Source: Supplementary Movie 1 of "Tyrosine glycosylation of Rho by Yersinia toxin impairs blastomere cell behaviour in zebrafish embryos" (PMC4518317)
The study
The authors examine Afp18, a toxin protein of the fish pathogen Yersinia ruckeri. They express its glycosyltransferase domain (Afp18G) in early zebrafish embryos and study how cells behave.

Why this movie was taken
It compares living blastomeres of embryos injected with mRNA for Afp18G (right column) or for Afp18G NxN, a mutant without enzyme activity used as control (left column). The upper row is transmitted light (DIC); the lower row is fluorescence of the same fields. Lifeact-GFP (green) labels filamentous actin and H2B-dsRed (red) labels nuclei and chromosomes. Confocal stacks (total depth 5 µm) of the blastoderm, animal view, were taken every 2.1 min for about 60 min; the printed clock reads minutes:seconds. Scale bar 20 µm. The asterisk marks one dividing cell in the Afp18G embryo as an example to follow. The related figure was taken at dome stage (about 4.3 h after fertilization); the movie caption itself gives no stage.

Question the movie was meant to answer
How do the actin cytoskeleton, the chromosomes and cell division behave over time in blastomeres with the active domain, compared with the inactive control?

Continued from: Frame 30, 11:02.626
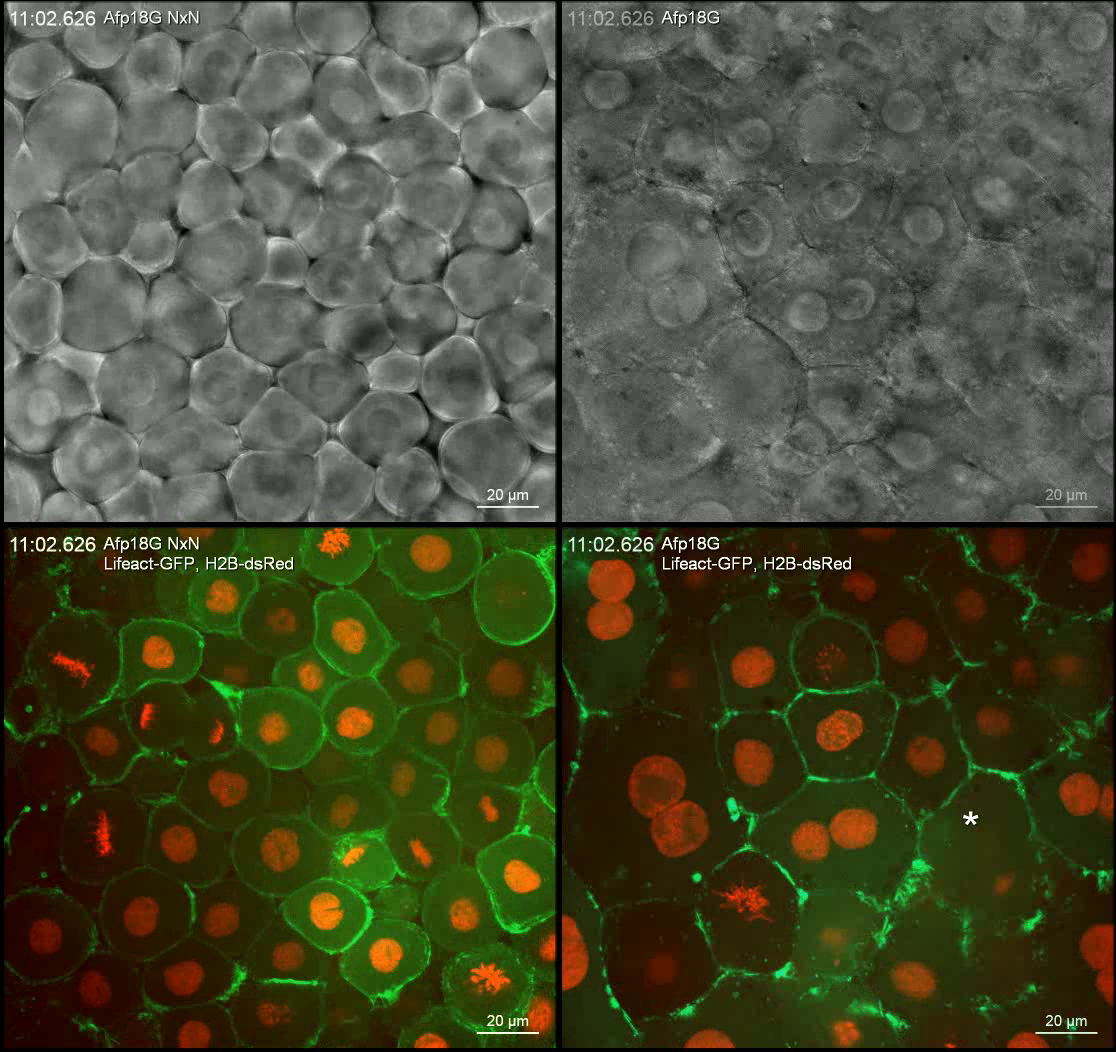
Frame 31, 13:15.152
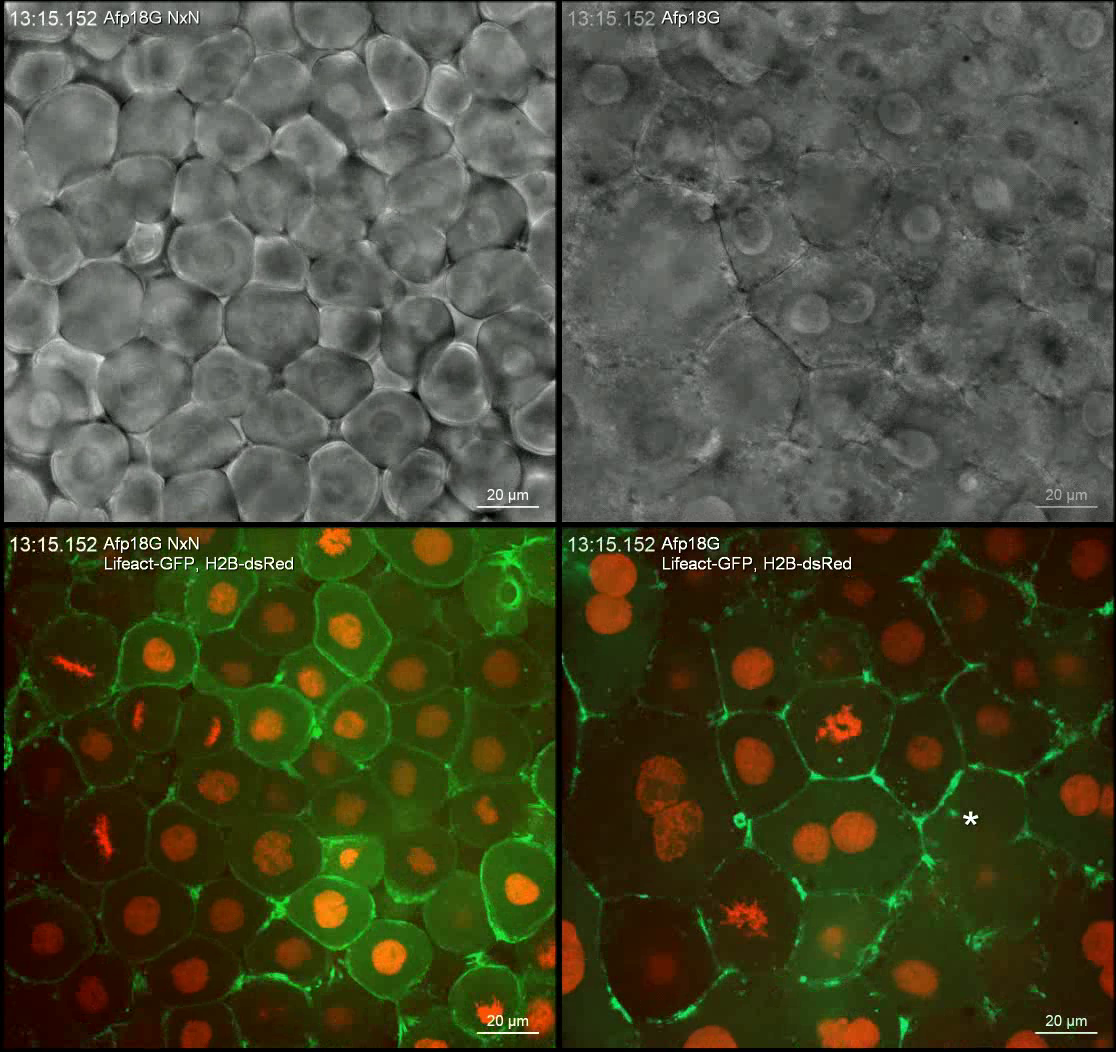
The active domain lets even a multinucleate cell enter another mitosis. In the large Afp18G cell on the left flank, two touching nuclei coarsen and lose their smooth contours together, and both outlines vanish in DIC, indicating nearly simultaneous envelope breakdown. Such synchrony suggests that shared cytoplasm exposes both to the same Cdk1 activity, and no actin border separates them. At the lower margin, a cell that held one chromosome figure at 0:00 now contains two large touching nuclei, with a small chromatin body between them and no actin border. Its cleavage probably failed too, although the second nucleus came into view only now. The cell just above the central binucleate one has condensed its chromosomes. The upper mitotic cell has lost its actin ring and its profile is now about 20 µm across, against 31 µm at 8:50, so a daughter hidden along the viewing axis cannot be excluded. The asterisked cell still shows no partition.

In the control, Lifeact-GFP now lines a complete border between the recently divided pair, and chromatin in the earlier sister pair is broadening into probable new nuclei. One large round mitotic cell at the upper right has given way to a smaller profile with a bright actin ring about 9 µm across, probably a contractile ring viewed end-on, though a membrane protrusion is possible.

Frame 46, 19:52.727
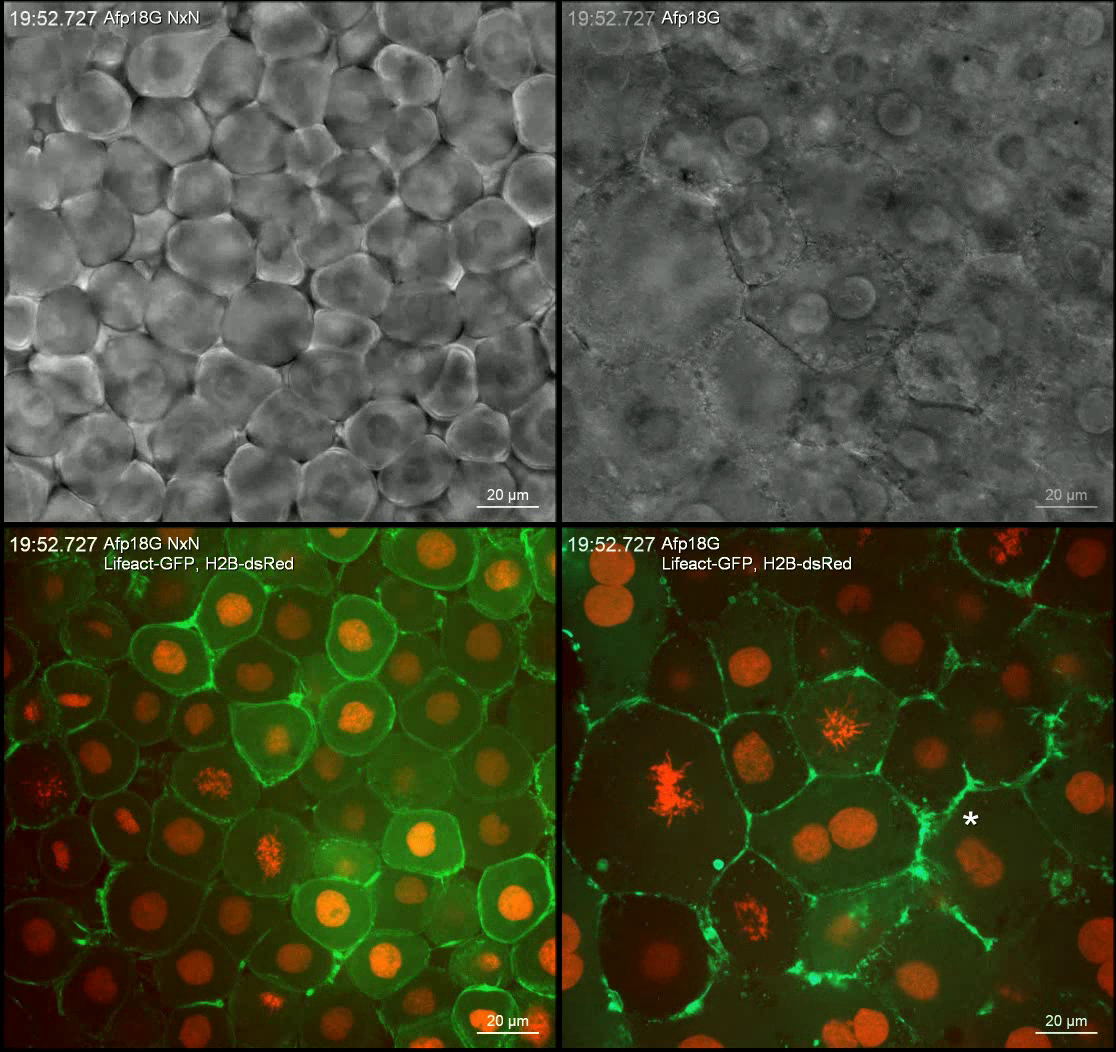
Failed cytokinesis in the Afp18G embryo now appears to feed into the next mitosis. In the large left-flank cell, the two neighbouring nuclei released their chromosomes as separate clusters by 15:27. Within about four more minutes these had merged into one oversized, irregular figure with protruding arms. A shared or fused spindle array has probably gathered both genomes, although spindle poles are unlabelled.

In the asterisked cell, two blurred chromatin masses come back into view at 15:27 only about 9 µm apart, and by 17:40 they touch as a two-lobed nucleus with no actin border through it. Sets that had been about 18 µm apart have thus come together again, which a closed partition would prevent, so cleavage failure is now well supported.

Another Afp18G cell may become binucleate by a different route. Just above the asterisked cell, the actin border between two interphase neighbours, clear at 15:27, fades to background by 19:52, and its DIC line is gone. Late furrow regression or fusion could explain this, but so could loss of actin from a membrane that persists. The lower rosette is still before anaphase after about 15 min, hinting at mitotic delay.

In the control, the left-hand plate separated by 15:27, and its sets now lie about 24 µm apart in distinct rounded cells. The small actin ring is gone by 15:27, leaving a smaller nucleated cell, which fits a contractile ring that closed, although the sister is not visible.

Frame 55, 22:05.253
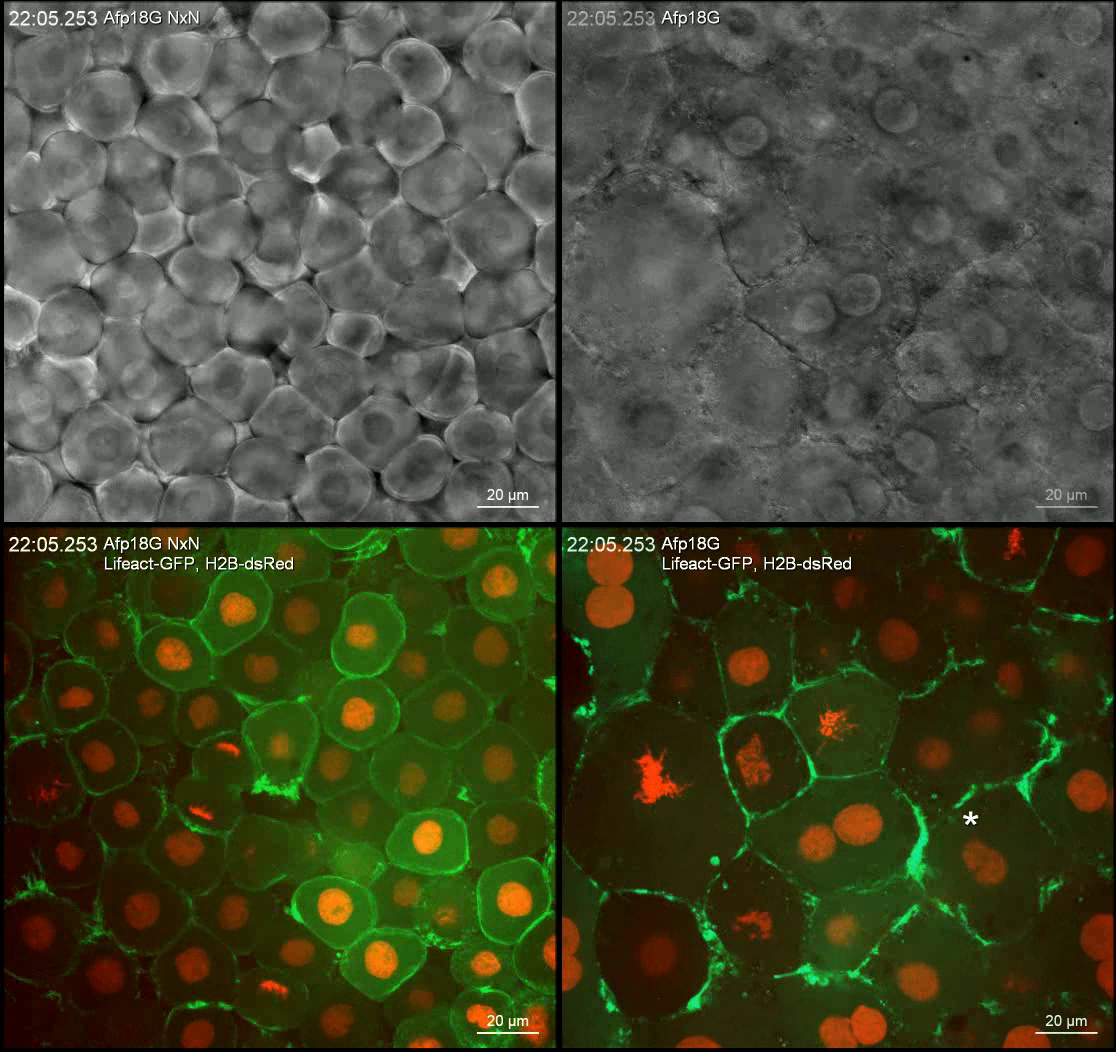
The active domain still lets a cell build a mitotic cortex. In the Afp18G cell above and to the left of the central binucleate cell, the nucleus turns from grainy to condensed and its outline vanishes in DIC, while Lifeact-GFP strengthens into a nearly complete rim around a more compact profile. The upper mitotic cell assembled a similar ring earlier, so mitotic entry or progress probably still drives actin assembly, through residual Rho activity or another route. What may be missing is focusing that actin at the equator.

The left-flank cell has drawn its merged chromosomes into a tighter mass without anaphase. The lower rosette, hollow at 19:52, now fills a smaller area with blurred arms, so it may be leaving mitosis or sending one set out of the section. The asterisked cell keeps its two-lobed nucleus undivided, while actin consolidates into a thick cable on its border with the binucleate cell. The border lost between its two upper neighbours has not returned.

In the control, scattered chromosomes become two bars about 22 µm apart within one interval, with two bodies in DIC. A neighbour of the dividing pair extends an actin-rich ruffle, perhaps a protrusion.

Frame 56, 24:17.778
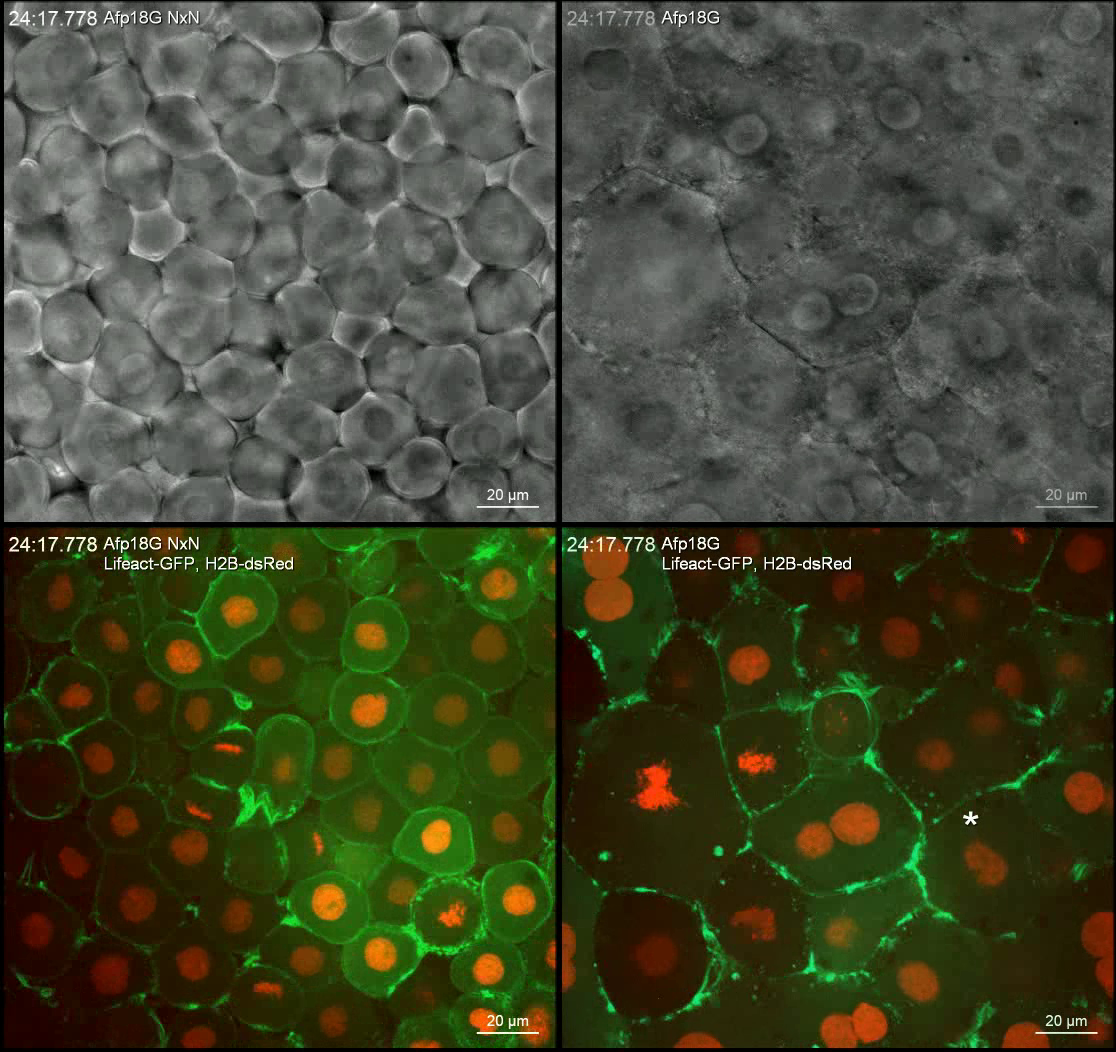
Active Afp18G may still allow a transient actin ring to form. In the mitotic cell above the central binucleate one, chromosomes fade within one interval while Lifeact-GFP forms a closed circle about 22 µm across, inside a polygon that spanned about 35 µm. As that figure was probably a plate seen end-on, its sets may have left the focal depth, leaving an equatorial ring in view; mitotic rounding would look similar. Rims in the cell below the central one, in a cell at the upper margin and in the upper cell also appeared as their chromosomes dimmed, then vanished. The timing suggests a cortical contraction near anaphase that does not persist in this plane.

Its left-hand neighbour has gathered condensed chromosomes into a compact plate. The left-flank cell keeps a dense, lobed mass without anaphase, and the asterisked nucleus stays undivided. The adjoining actin cable has thinned, so it was not a stable consolidation.

In the control, an actin border now lies between the two separated bars, supporting cleavage. Another control cell condenses its chromosomes within a thick, rough cortex, so strong mitotic actin is not an Afp18G effect.

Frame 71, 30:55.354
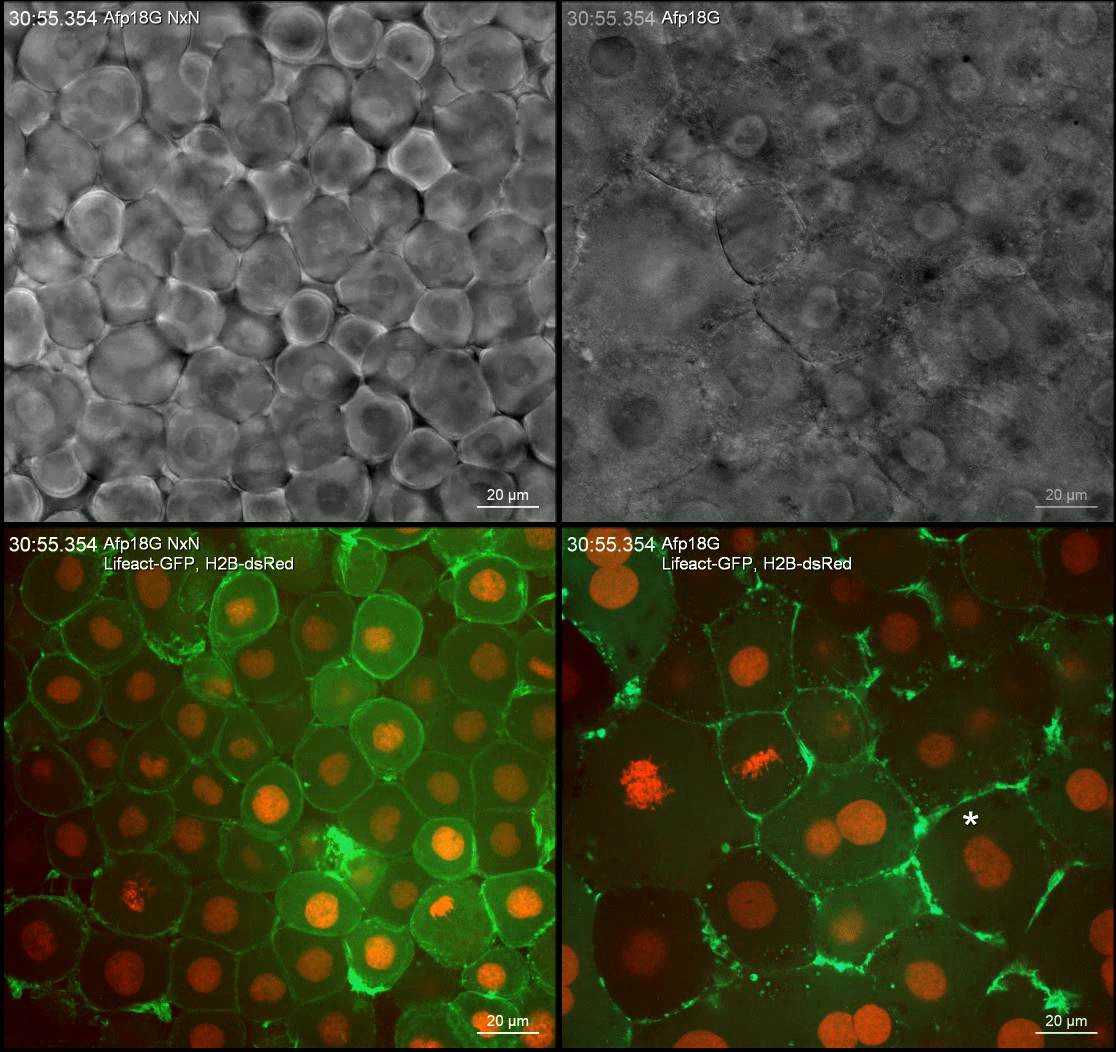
Cells with active Afp18G can leave mitosis without visibly dividing. The lower rosette gives way by 26:30 to one smooth, rounded nucleus that then enlarges, and a nuclear outline returns in DIC. No separated sets or actin partition appear, so the cell either exited without segregating or sent one set out of the imaged depth.

In the cell above the central binucleate one, the actin circle breaks up by 26:30 without narrowing further in view. Small chromatin specks and then a faint nucleus occupy a profile of about 25 µm, smaller than the polygon it filled before mitosis. That fits an unproductive ring or relaxed rounding, but also a cleavage along the viewing axis with one daughter out of focus. Its left-hand neighbour rounds up around a persistent plate, so the active domain does not abolish mitotic rounding. The left-flank cell still has unseparated chromosomes about 17 minutes after envelope breakdown, perhaps because its spindle must attach two genomes.

The bright control cell is faster: scattered chromosomes form a plate by 28:42, then only a smaller, displaced bar remains, probably one anaphase set. The asterisked nucleus stays two-lobed and unpartitioned.

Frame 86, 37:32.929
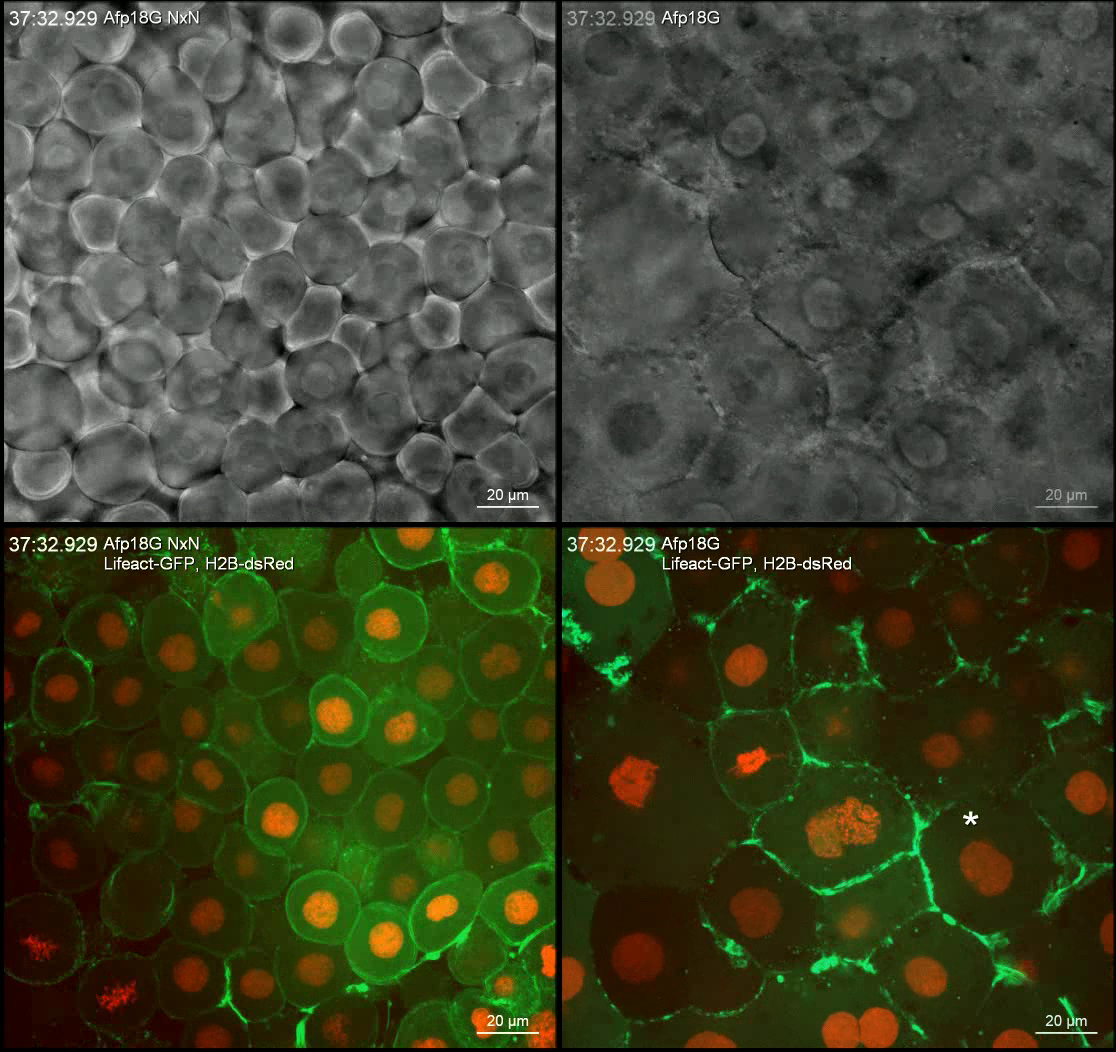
The central binucleate Afp18G cell now enters another mitosis. Its two smooth nuclei coarsen together by 35:20, then form one crowded field of condensing chromatin with no actin border between them, again suggesting that shared cytoplasm delivers one Cdk1 signal. Failed cleavage therefore does not block the next chromosome cycle. Actin thickens on its lower edge and beside the asterisked cell, so that thinned cable has been rebuilt; it stays at cell borders.

The left-flank cell is probably leaving mitosis without anaphase. Its chromatin has lost its protruding arms and smoothed, and H2B-dsRed in it is about a third dimmer than at 26:30, as expected when chromosomes start to decondense. This comes roughly 24 minutes after envelope breakdown, consistent with a delay followed by slippage. Its rounded neighbour still keeps an unseparated plate. The asterisked nucleus remains undivided.

In the bright control cell, the remaining chromosome bar rounds into a smooth nucleus within a continuous cortex, supporting my anaphase reading, although its sister set is not visible. Two control cells nearby condense their chromosomes, while another loses its figure from view, through anaphase or a depth shift.

